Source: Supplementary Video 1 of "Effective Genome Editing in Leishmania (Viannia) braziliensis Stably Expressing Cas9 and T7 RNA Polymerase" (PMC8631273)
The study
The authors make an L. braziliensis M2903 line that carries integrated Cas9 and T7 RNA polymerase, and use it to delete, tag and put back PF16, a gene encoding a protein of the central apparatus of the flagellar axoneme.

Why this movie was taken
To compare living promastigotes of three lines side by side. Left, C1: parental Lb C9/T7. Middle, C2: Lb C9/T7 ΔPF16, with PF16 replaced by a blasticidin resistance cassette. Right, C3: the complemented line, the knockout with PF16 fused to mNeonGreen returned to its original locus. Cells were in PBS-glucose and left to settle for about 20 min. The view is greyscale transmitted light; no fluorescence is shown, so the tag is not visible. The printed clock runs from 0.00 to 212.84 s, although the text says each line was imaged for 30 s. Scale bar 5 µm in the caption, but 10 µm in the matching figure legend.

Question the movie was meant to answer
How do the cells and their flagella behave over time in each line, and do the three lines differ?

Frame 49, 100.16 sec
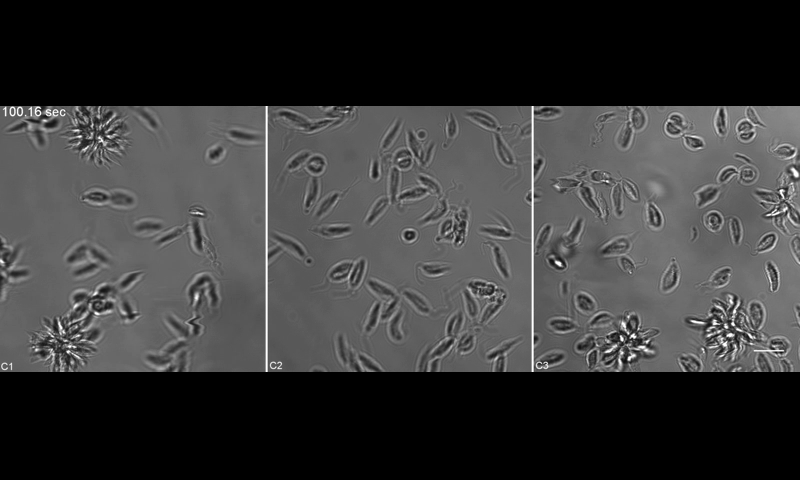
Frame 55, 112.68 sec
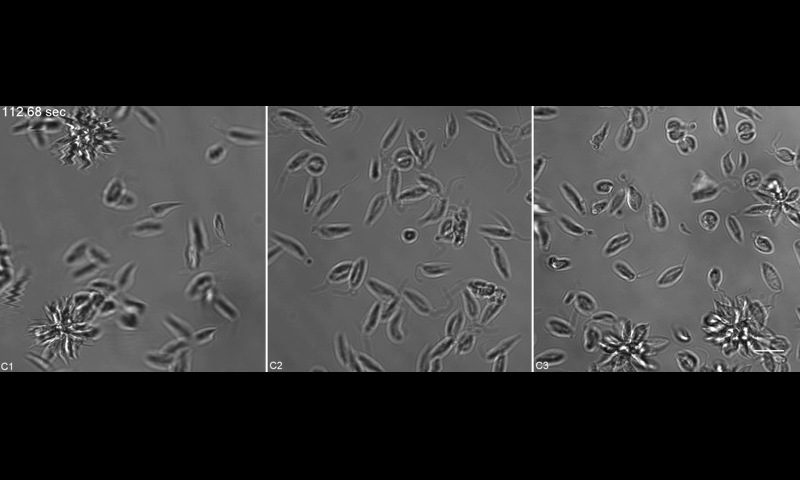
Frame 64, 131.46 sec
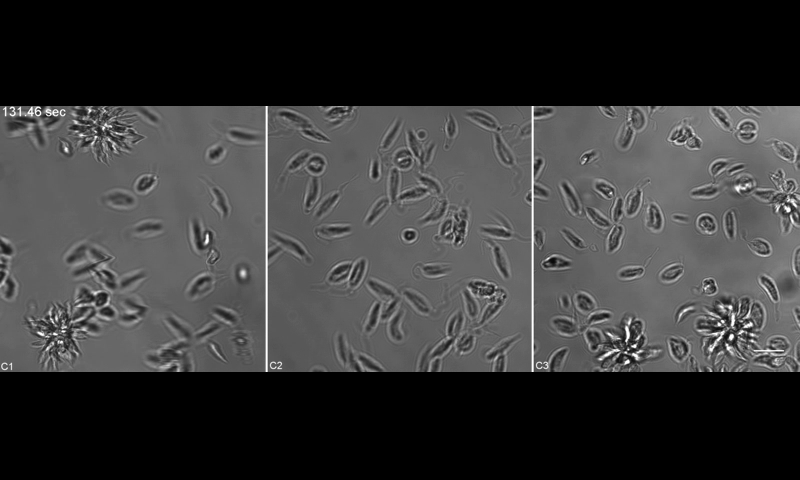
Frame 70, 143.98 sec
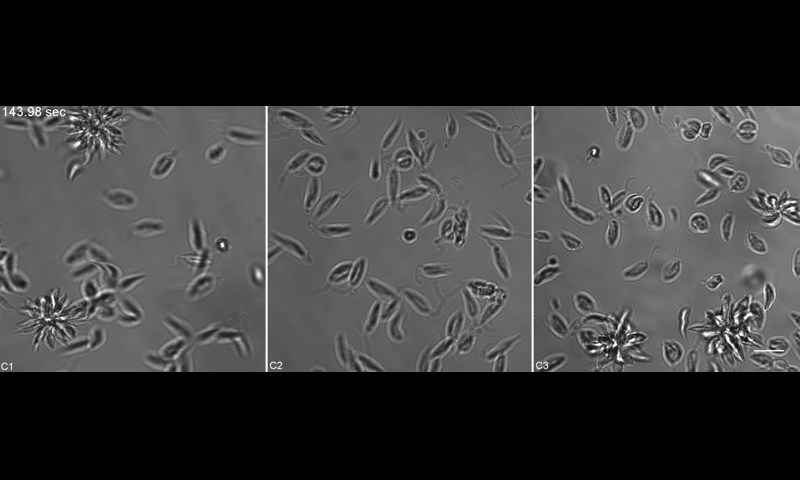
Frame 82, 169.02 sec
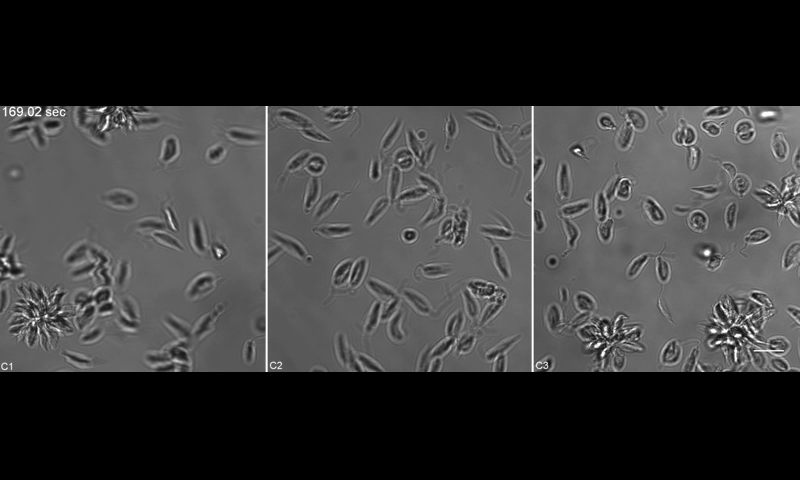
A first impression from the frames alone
Toothed and zigzag outlines may hold a within-image record of fast shaking. Seen: some bodies and rosette arms have regular teeth or zigzags in single images, while nearby cells stay smooth. Horizontal streaks beside other moving cells suggest line-by-line acquisition. Inference: if so, each outline works as a small kymograph. Tooth spacing times line time would give a shaking frequency that the roughly six-second clock interval cannot. The movie could then yield beat-related frequencies for all three lines, including the kinked knockout flagellum.

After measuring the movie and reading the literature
Zigzag parasites come from a slow line scan
The sawtooth outlines on a few Leishmania cells most likely arise because a laser-scanning microscope drew each picture line by line while the cells shook; they mark movement, but they give no calibrated shaking rate.

What cannot be tested comes first. No line time, killed-cell scan or high-speed video of these lines is available, so no true shaking frequency can be given, and the camera movie failed as a control for my score.

Some Leishmania bodies and rosette arms here look like saws. The movie holds only 35 different images, each repeated three times. I found clear teeth on six structures in 4 of the 35 images: two in the parental line at frame 55, single parental cells at 79 and 82, and complemented arms at 52 and 79. Cells beside them are smooth, and the frame-55 zigzags are gone one image later. The first reader's lead example, the slender cell at frame 49, has no measurable period.

The likely cause is line-by-line scanning. Methods assign motility-phenotype videos to a Zeiss LSM 780, a laser-scanning instrument. Tooth energy along rows exceeded columns in 34 of 35 parental, 31 of 35 complemented and 0 of 35 knockout images, and a row shift imposed on a still image reproduced the signature. In frame 55 the two lower halves of a rosette share their row shifts (r=0.69; the only image of 35 above 0.5). Against this, the score also favoured rows in 59 of 59 toothless Video 2 C3 frames, and displacement size did not separate toothed from still regions. The case therefore rests on instrument, smooth neighbours, transience and coherence together.

Two structures, in one image, gave periods: about 6 and 8.5 rows. If the clock's 6.26 s is the image interval, these are at least about 7 and 5 Hz, near the ~5 Hz base-to-tip beat of L. mexicana. If the text's 30 s were right they would exceed 35 Hz, above published beats. What shakes the cells, own beating or neighbours, is untested.

One of four knockout flagellum regions viewed looks zigzag in several images from 64 to 91. Repeated turns were traced only at frame 79; frame 88 gave one turn, and a smooth-looking frame 103 traced much like 79, so bending without fast oscillation is not excluded. The paper already plots residual ΔPF16 tip motion, and occasional low-frequency actuation is in print for L. mexicana.

Verdict: a scan artefact of known principle that marks movement without calibrated frequency. Its use is as a warning: toothed shapes here should not be read as morphology.

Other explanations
1. Real corrugated or kinked bodies: about 3% for the six clear cases; the frame-55 zigzags are absent one image later and arms share row shifts.
2. Stage or microscope vibration: about 2%; neighbours are smooth.
3. Interlacing or compression: about 3%; teeth span 6-12 rows and still cells lack them.
4. Pushing or rocking by neighbours instead of own beating: open for rosettes and clusters, about 40% for any one arm. It concerns the cause of the shaking, not the scan origin.
5. Knockout flagellum: a static or slowly changing bend instead of fast oscillation, about 40%. Frame 103, which looks smoothly bent, gave nearly the same turns as frame 79 in the automatic trace, though that trace partly followed the cell body.
6. Frame-49 slender cell is textured and not shaken: open; it failed the periodicity test.

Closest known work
Nearest for the artefact: PMC13289718 (opened by keyword): scanning and rolling-shutter images distort because rows are captured in sequence, and the motion can be recovered; same principle, eyes and test targets instead of parasites. PMC10347156 (not opened; abstract opening): vibration from rolling-shutter row offsets, space camera.
Nearest for the knockout: PMC12233823 (opened by keyword): L. mexicana ΔIC140 and ΔPF16 described as curled-up paralysed flagella showing only occasional low-frequency actuation of parts of the flagellum; same kind of motion, other species.
Beat rates: PMC7595685 (opened by keyword): L. mexicana 20-25 Hz tip-to-base, ~5 Hz base-to-tip. PMC5110981 (opened by keyword): live L. donovani 20.8 Hz; about 4 Hz ciliary waveform in cAMP-treated reactivated cells. 
PMC6615630 and PMC5733176 (opened by keyword): ΔPF16 paralysed or immotile in L. mexicana and L. donovani.
Left as new: only the note that this particular movie carries the distortion, and one L. braziliensis ΔPF16 flagellum that seems to move in bouts.

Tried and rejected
Frame 49 as a clean kymograph: no agreed period. Row-shift spectra elsewhere: still cells, frames 1, 52 and 58 and the transposed controls also gave peaks, mostly at 9-14 rows, so long periods by that method are not evidence, and the 8.5-row rosette value is weaker than the 6-row arm. Displacement rms: did not discriminate. Video 2 as a control for the score: 59/59 row>column in C3 without visible teeth, undefined values in C1 and C2 crops. Video 2 tip spectra (Nyquist 10 Hz): no single beat peak; 0.53 of power above 3 Hz in C1 and C3, 0.15 in C2. Automatic ridge traces on 12 knockout images often followed the cell body or background, and frame 103 resembled frame 79; in a tighter box frame 79 kept its turns but frame 88 gave one turn. Killed-cell control and raw metadata unavailable.

